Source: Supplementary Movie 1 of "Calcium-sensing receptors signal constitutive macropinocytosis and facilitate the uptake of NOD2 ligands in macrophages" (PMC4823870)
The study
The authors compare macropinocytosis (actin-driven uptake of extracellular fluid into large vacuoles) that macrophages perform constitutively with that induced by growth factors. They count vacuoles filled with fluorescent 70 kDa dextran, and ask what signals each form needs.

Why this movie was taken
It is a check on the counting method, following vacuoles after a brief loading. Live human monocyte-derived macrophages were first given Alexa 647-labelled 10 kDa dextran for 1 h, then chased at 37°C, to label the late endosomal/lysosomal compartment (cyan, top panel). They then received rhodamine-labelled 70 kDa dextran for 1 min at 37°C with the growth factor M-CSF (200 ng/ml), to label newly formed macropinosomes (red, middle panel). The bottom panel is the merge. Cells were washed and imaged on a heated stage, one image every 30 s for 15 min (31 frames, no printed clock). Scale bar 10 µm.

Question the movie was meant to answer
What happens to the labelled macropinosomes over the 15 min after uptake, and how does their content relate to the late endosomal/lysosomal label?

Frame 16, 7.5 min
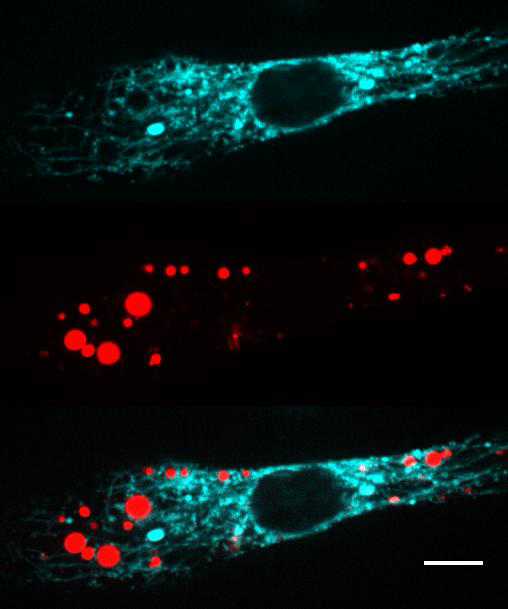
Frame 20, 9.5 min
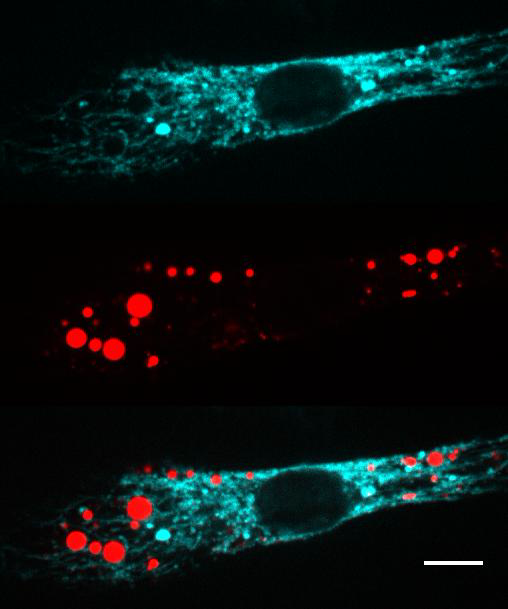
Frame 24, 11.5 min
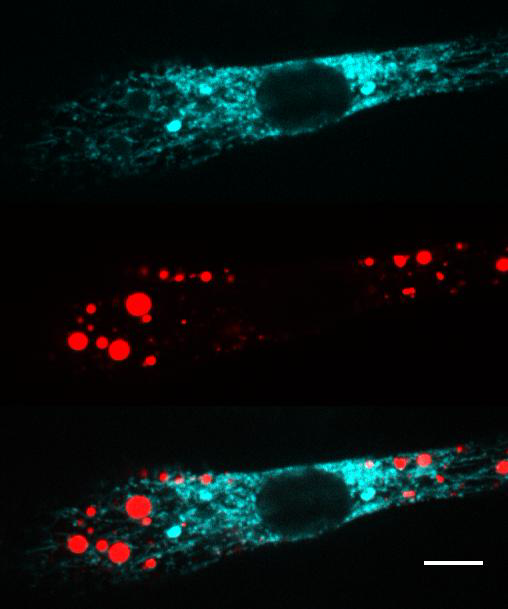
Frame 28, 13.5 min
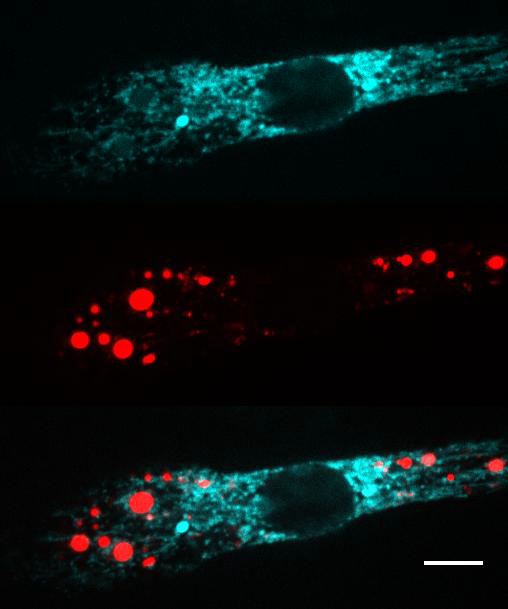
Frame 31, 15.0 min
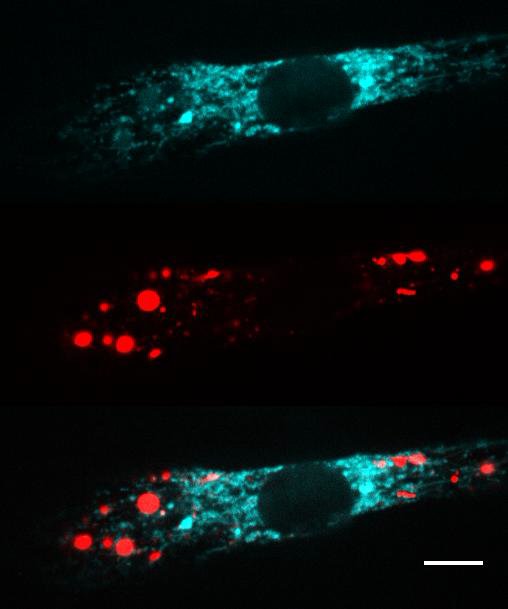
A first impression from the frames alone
Near-synchronous onset of lysosomal dextran signal in separated large macropinosomes. Seen: after about 10 min as dark holes, several large vacuoles of different size and surroundings start to gain 10 kDa signal within about a minute of each other (about 10.0-10.5 min). They then fill evenly and keep their shape and their 70 kDa cargo. Known: in other macrophages, macropinosomes acquire lysosomal identity around this age. Inference: if fusion were a chance event at each vacuole, onsets should scatter, so a shared timing suggests an age clock (for example a Rab5-to-Rab7/HOPS switch) or a cell-wide signal that licenses fusion. A common focus drift or cell thinning could fake the synchrony by adding out-of-focus lysosome signal to all lumens.

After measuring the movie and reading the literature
Four drinking vacuoles fill from lysosomes together
In one human macrophage, four large fluid-filled vacuoles taken up in the same one-minute pulse stayed nearly free of lysosome dye for about nine minutes and then began to fill with it within about one and a half minutes of each other, while some smaller labelled vacuoles did not fill.

The cause of the shared timing cannot be settled from this movie, and the fair test of synchrony came out weak. If every vacuole waits 6-9 min and then fuses at random, four onsets as close as these occur in 2-40% of simulations. What follows is a description of four vacuoles in one cell.

A macrophage that drinks in a large vacuole eventually mixes its contents with lysosomes. The movie was taken to argue that such mixing is minimal for 15 min. In 4 of 14 tracked vacuoles, three in the broad end and one beyond the nucleus, the lumen is dark or nearly so until about 9 min and then brightens. Fitted onsets are 10.2, 10.1, 8.9 and 9.0 min; other fitting choices leave a spread near 1.25 min. Lumen signal rises roughly five- to eightfold, and the lumens become smooth discs.

Artefacts explain this poorly. Background, nucleus and sharpness show no step, and random co-moving discs do not gain. A 2.3 µm vacuole between two that fill, also saturated in red, gains 1.2 units, and another small one gains nothing; a ramp as small as the weakest filler's, added to them artificially, is recovered. Against a clean verdict, two of the four do not become brighter than their rims, total cyan falls and nuclear area drifts. Without z-stacks a small haze contribution remains possible.

What sets the time is inference. The vacuoles came from one 1-min pulse and are nearly the same age, so a common lag is what ordinary maturation predicts. In mouse macrophages given M-CSF, Rab7 is present at 7 min and a lysosomal transporter, absent at 7, is present at 15 min. A review places lysosome fusion within 15 min and illustrates two macropinosomes receiving endolysosomal dye in one sequence. A cell-wide signal cannot be separated from age with one pulse. The non-fillers show age alone is not sufficient; size or docking may add a condition, but one small vacuole filled late, near frame 23, and another has an onset that moves with the fit window.

The paper reports only 'limited' mixing; Supplementary Fig. 1e,f shows vacuole cargo and number, not lysosome dye. The most relevant primary papers could not be opened. I judge this a real, measured instance of known macropinosome-lysosome maturation. New here are only the lag and spread in four vacuoles, with dark neighbours. Two pulses of different colour, in many cells, would decide.

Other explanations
1. Cell-wide licensing event. For: vacuoles on both sides of the nucleus start close together. Against: no other visible step, and same-pulse non-fillers. Not separable from age here. About 12%.
2. Independent chance fusion. Strictly memoryless from time zero fits poorly (0.4-1.5% for four; 0.6-8% for the first four of six). With a lag before it, it fits acceptably (2-40%), and the four were chosen because they filled. The lag-plus-chance form is compatible with the best reading; the memoryless form about 10%.
3. Focus drift, thinning or haze. Against: mid and bot stay dark although the fit would see a tip-sized ramp, nucleus and background flat, sharpness 0.16-0.18 throughout, random discs do not gain, lumen texture smooths. For: thresholded nuclear area grows steadily and total cyan falls, so slow shape or focus change or bleaching exists; upper and lower do not exceed their rims. About 6%.
4. Rhodamine bleed-through as cargo concentrates. Against: lumens were saturated in red and dark in cyan for minutes, and mid is equally saturated. Saturation prevents a full test. About 2%.
5. Local lysosome supply. Final level follows rim density across the four, but right's rim was dense long before it filled. Likely sets amount, about 5% as the cause of onset.

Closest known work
Nearest opened: PMC6304739. It states macrophage macropinosomes gain early then late markers before fusing with lysosomes, all within 15 min, and its Fig. 2 legend describes two macropinosomes in one M-CSF-stimulated macrophage receiving preloaded endolysosomal dyes in one sequence, small solute first (kiss-and-run). Same: stimulus, assay direction, more than one recipient vacuole. Differs: the passages read give no onset time or spread. Left as new: only the measured lag (9-10 min) and spread (about 1.3 min) in four vacuoles of one human macrophage, with unfilled same-pulse neighbours.
PMC9203271 (opened): Rab7 at 7 min, ClC-7 at 15 min on M-CSF-induced macropinosomes; same timetable, but fixed-time staining and no content mixing.
PMC2726762 (opened): Rab21 leaves before LAMP1 arrives in RAW264 cells; membrane markers, not content.
PMC4973667 (opened): HeLa, Rab7 at 15-30 min then LAMP1; slower, virus cargo.
PMC10309190 and PMC9630563: opened, no matching onset result in passages read.
Not available: PMC2119679 (Racoosin & Swanson 1993), PMC4602043, PMC4265739. These primary papers may already contain the timing.

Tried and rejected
First tracking script failed, rewritten. 'Lower' before about frame 9 and 'upper' before frame 4 are unreliable, so timing used frames from 9-11 on. far enters already partly filled; row2, row3 and b7 have short tracks; row1, row0 and right2 lie in bright surroundings, so none was used for timing. row1 gains 77 units with an unstable onset (frame 11.2 or 19.6), sm fills late (frame about 23), row0 shows no ramp, right2 falls by 45: these count against a simple cell-wide switch or are unusable. The memoryless null first used was too easy to beat; with a lag it is not rejected. Bleed-through, gain change, haze and pure shrinkage were tested and are not favoured.

